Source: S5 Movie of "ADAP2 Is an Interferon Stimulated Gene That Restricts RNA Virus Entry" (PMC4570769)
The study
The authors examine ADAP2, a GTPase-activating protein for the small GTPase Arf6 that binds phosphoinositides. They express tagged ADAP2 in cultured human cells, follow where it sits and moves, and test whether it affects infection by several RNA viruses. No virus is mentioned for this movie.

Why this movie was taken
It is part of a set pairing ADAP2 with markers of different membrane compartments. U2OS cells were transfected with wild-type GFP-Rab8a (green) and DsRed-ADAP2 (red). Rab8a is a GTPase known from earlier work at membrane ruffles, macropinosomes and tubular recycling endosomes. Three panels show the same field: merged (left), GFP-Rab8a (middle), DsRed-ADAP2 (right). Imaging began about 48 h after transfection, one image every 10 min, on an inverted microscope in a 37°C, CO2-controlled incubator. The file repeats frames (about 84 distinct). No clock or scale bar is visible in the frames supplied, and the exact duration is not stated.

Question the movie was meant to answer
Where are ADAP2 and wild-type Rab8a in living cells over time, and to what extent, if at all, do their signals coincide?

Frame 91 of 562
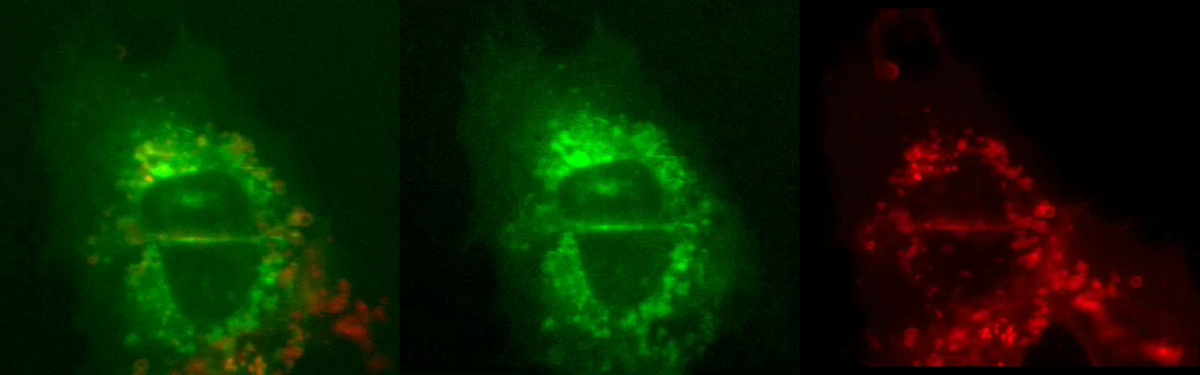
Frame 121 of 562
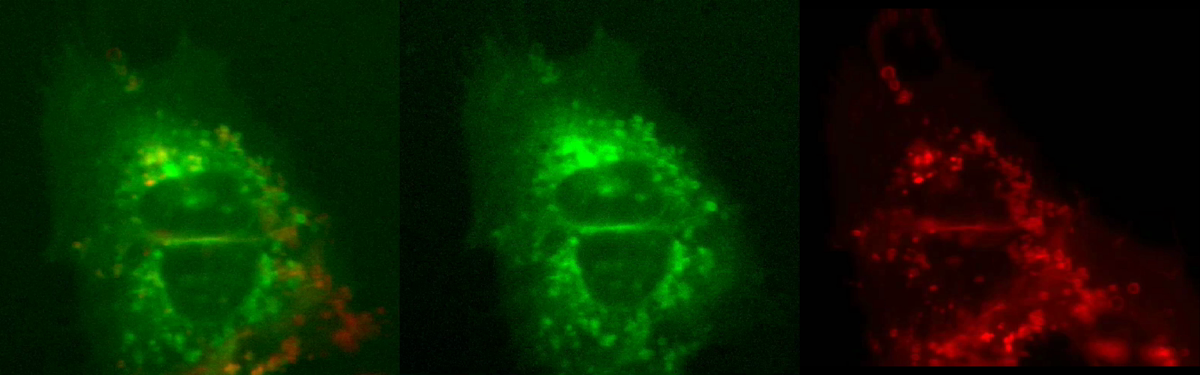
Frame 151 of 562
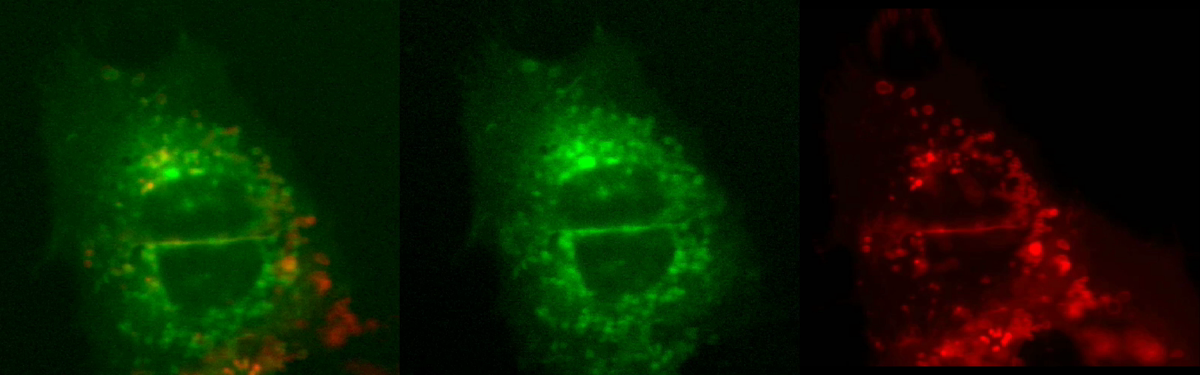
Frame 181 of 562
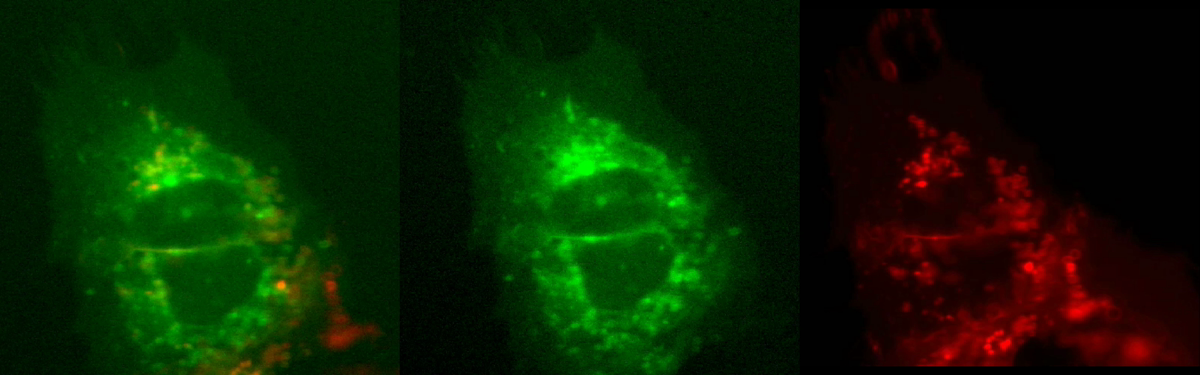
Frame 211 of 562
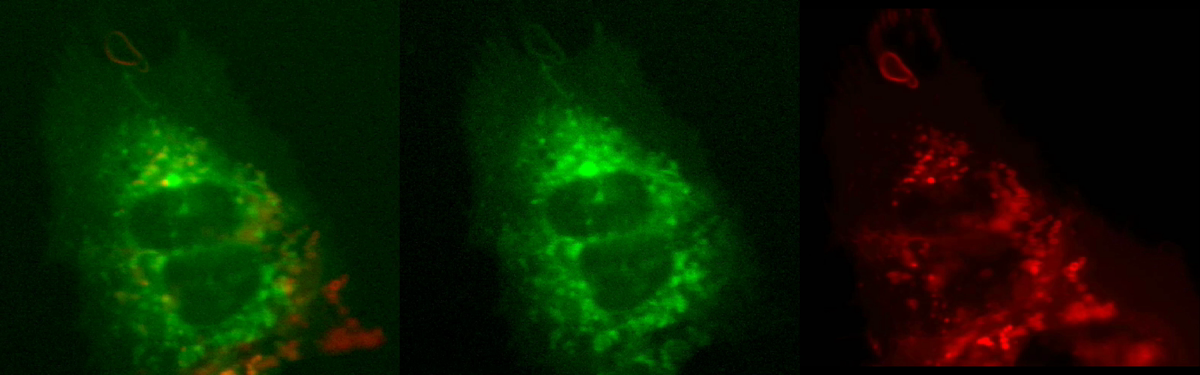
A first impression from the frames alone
One spot on the cell edge repeatedly produces ADAP2-outlined rings. Seen: ADAP2 marks a hooked or ring-like body at or just inside the same arm tip at 78-91, a chain at 109-124, rings spread inward at 139-155, a new elongated body at 170-186, a large loop at 201-217, a pair at 232-247 and another at 271-278, and a boxy body slightly further in at 299-307. No comparable series appears elsewhere on the visible margin, and the rest of the arch hardly moves. Inference: a fixed edge or adhesion next to a concave margin may repeatedly trigger phosphoinositide-rich cups, with ADAP2 limiting Arf6 there. That would be a lasting macropinocytic hot spot rather than random ruffling. Closure and uptake are not seen.

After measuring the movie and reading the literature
One cell-edge spot repeatedly shows ADAP2-outlined rings
In one cell, rings coated with the protein ADAP2 appeared at the same small edge spot in two separate bouts over about three hours, but smaller ADAP2 bodies also came and went at other edge sites, ring-shaped ruffles are already known to re-form in one place, and the source paper's own figure shows most of this sequence.

A U2OS cell making DsRed-ADAP2 and GFP-Rab8a has a notch in its upper margin, bordered by a faint, almost static ADAP2-positive arch. The first reader saw rings repeatedly at one arm tip and proposed a lasting macropinocytic hot spot.

The tests that would establish a hot spot are missing: there is no fast imaging, dextran, adhesion or phosphoinositide reporter at this site, and the GAP-dead movies could not be opened within the limit. The one that could be run, whether the spot is unique, came out partly against it.

The rings themselves are real. The file holds only 18 different images, each repeated 33 times, so the reader's window is eight images about 10 minutes apart. The tip carries a ring at t3 and a chain at t4, is empty at t5 with rings just inside, then carries rings and loops from t6 to t9; an inner ring follows at t10 and three small bodies at t11. That is two bouts in one cell, divided by a single empty image, with one further small spot at t14-t15. The loops also appear in the Rab8a channel.

A scan of 59 margin positions makes the notch the busiest (8-10 of 18 images; at most 6 elsewhere), and 37 were never occupied. But ten positions show two or more arrivals, five of them away from the notch, chiefly at the left cell junction. In another cell (S4), 16 of 82 positions do so. Only the large loops are confined to the notch, and the crowded lower margin could not be judged.

The best reading is ordinary ADAP2-associated ruffling or macropinosome formation at a busy, confined edge site. The paper supports the general process with dextran, EIPA and GAP mutants. From t6 to t10 one vacuole growing and breaking up remains possible; the Rab8a-bright inner loop of t8 has no equal at t9, which leans towards turnover without settling it. Outer rings at t6-t8 carry less Rab8a than inner ones at t8 and t10, in very few objects. What starts the rings, whether they close, and whether Arf6 is restrained there are untested.

Fig 4B of the paper boxes this site and shows t4-t11, for colocalisation only; the passages read mention no fixed site. Ring ruffles that re-form at one position are already described in fibroblasts (PMC4289068). What is left as new is ADAP2 on such rings at one notch in one overexpressing cell, so I score it low.

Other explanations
1) From t6 to t10, one long-lived vacuole or open cup growing, budding and breaking up (areas 267, 901, 688, 617, 380, then three bodies): ~0.25. For: the images join plausibly. Against: the Rab8a-bright inner t8 loop (74) has no equally bright loop at t9 (37, 38), though Rab8a could have left it. Not excluded; the t3-t4 bout would still be separate unless a vacuole moved in and back out.
2) No special site: an ADAP2-overexpressing cell makes rings or bodies at many margin places and this is the busiest of them. It overlaps with the best explanation and opposes the hot-spot reading. For: other recurrent sites in S5 and S4. Against: large loops only here; 37 of 59 sites never occupied.
3) Membrane drawn down the arch arm, a retraction fibre or matrix-attached remnant: ~0.08. For: static arch; a spot on the arm at t14 and on the margin at t15. Against: large loops appear at its base.
4) Edge folding or blebbing seen in widefield without closure: compatible with the best explanation; closure is unseen.
5) Artefact (codec, bleed-through, drift, repeated frames): ~0.02. Loops are in both channels and in the published stills; frame repetition only inflates the count of sightings.

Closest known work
NEAREST: PMC4289068 (opened): circular dorsal ruffles on fibroblasts 're-appear in a periodical manner at the same position' in small confined regions; typical intervals 5-6 min. Same: repeated ring-shaped ruffles at one place. Differs: dorsal actin rings, no ADAP2/Rab8a, far finer time sampling (a 5-6 min cycle would be undersampled here).
WHAT IS LEFT AS NEW: only that ADAP2 outlines the repeated rings at one notch in one cell.
PMC4570769 (source, opened): the same rings, read as colocalisation.
PMC8203412 (opened): Rab8a with Rab10 on premacropinosomes and their tubules; bears on the Rab8a tubule near the t7 loop, not on recurrence.
PMC8355319 and PMC4179697 (abstracts only): macropinosome formation and phosphoinositides; no recurring site in the abstracts.

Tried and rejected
Whole-panel registration gave inconsistent shifts; windowed matching gave ~50,-10. Automatic edge-object detection also picks up the static arch and crowded lower margin. My first control discs were few and hand-picked; I replaced them with a scan of the whole margin, which kept the notch as the busiest site but weakened uniqueness. That scan does not discriminate in S1 and failed to find a usable margin in S6, so neither counts for or against. First Rab8a values used boxes of unequal background; re-measured with tighter boxes and a surrounding frame, same order. No p value is given. The S2 clock steps ~7 min, so stated intervals are not exact in every movie; Fig 4B labels this sequence in 10-min steps. Searches found no ADAP2 site study.

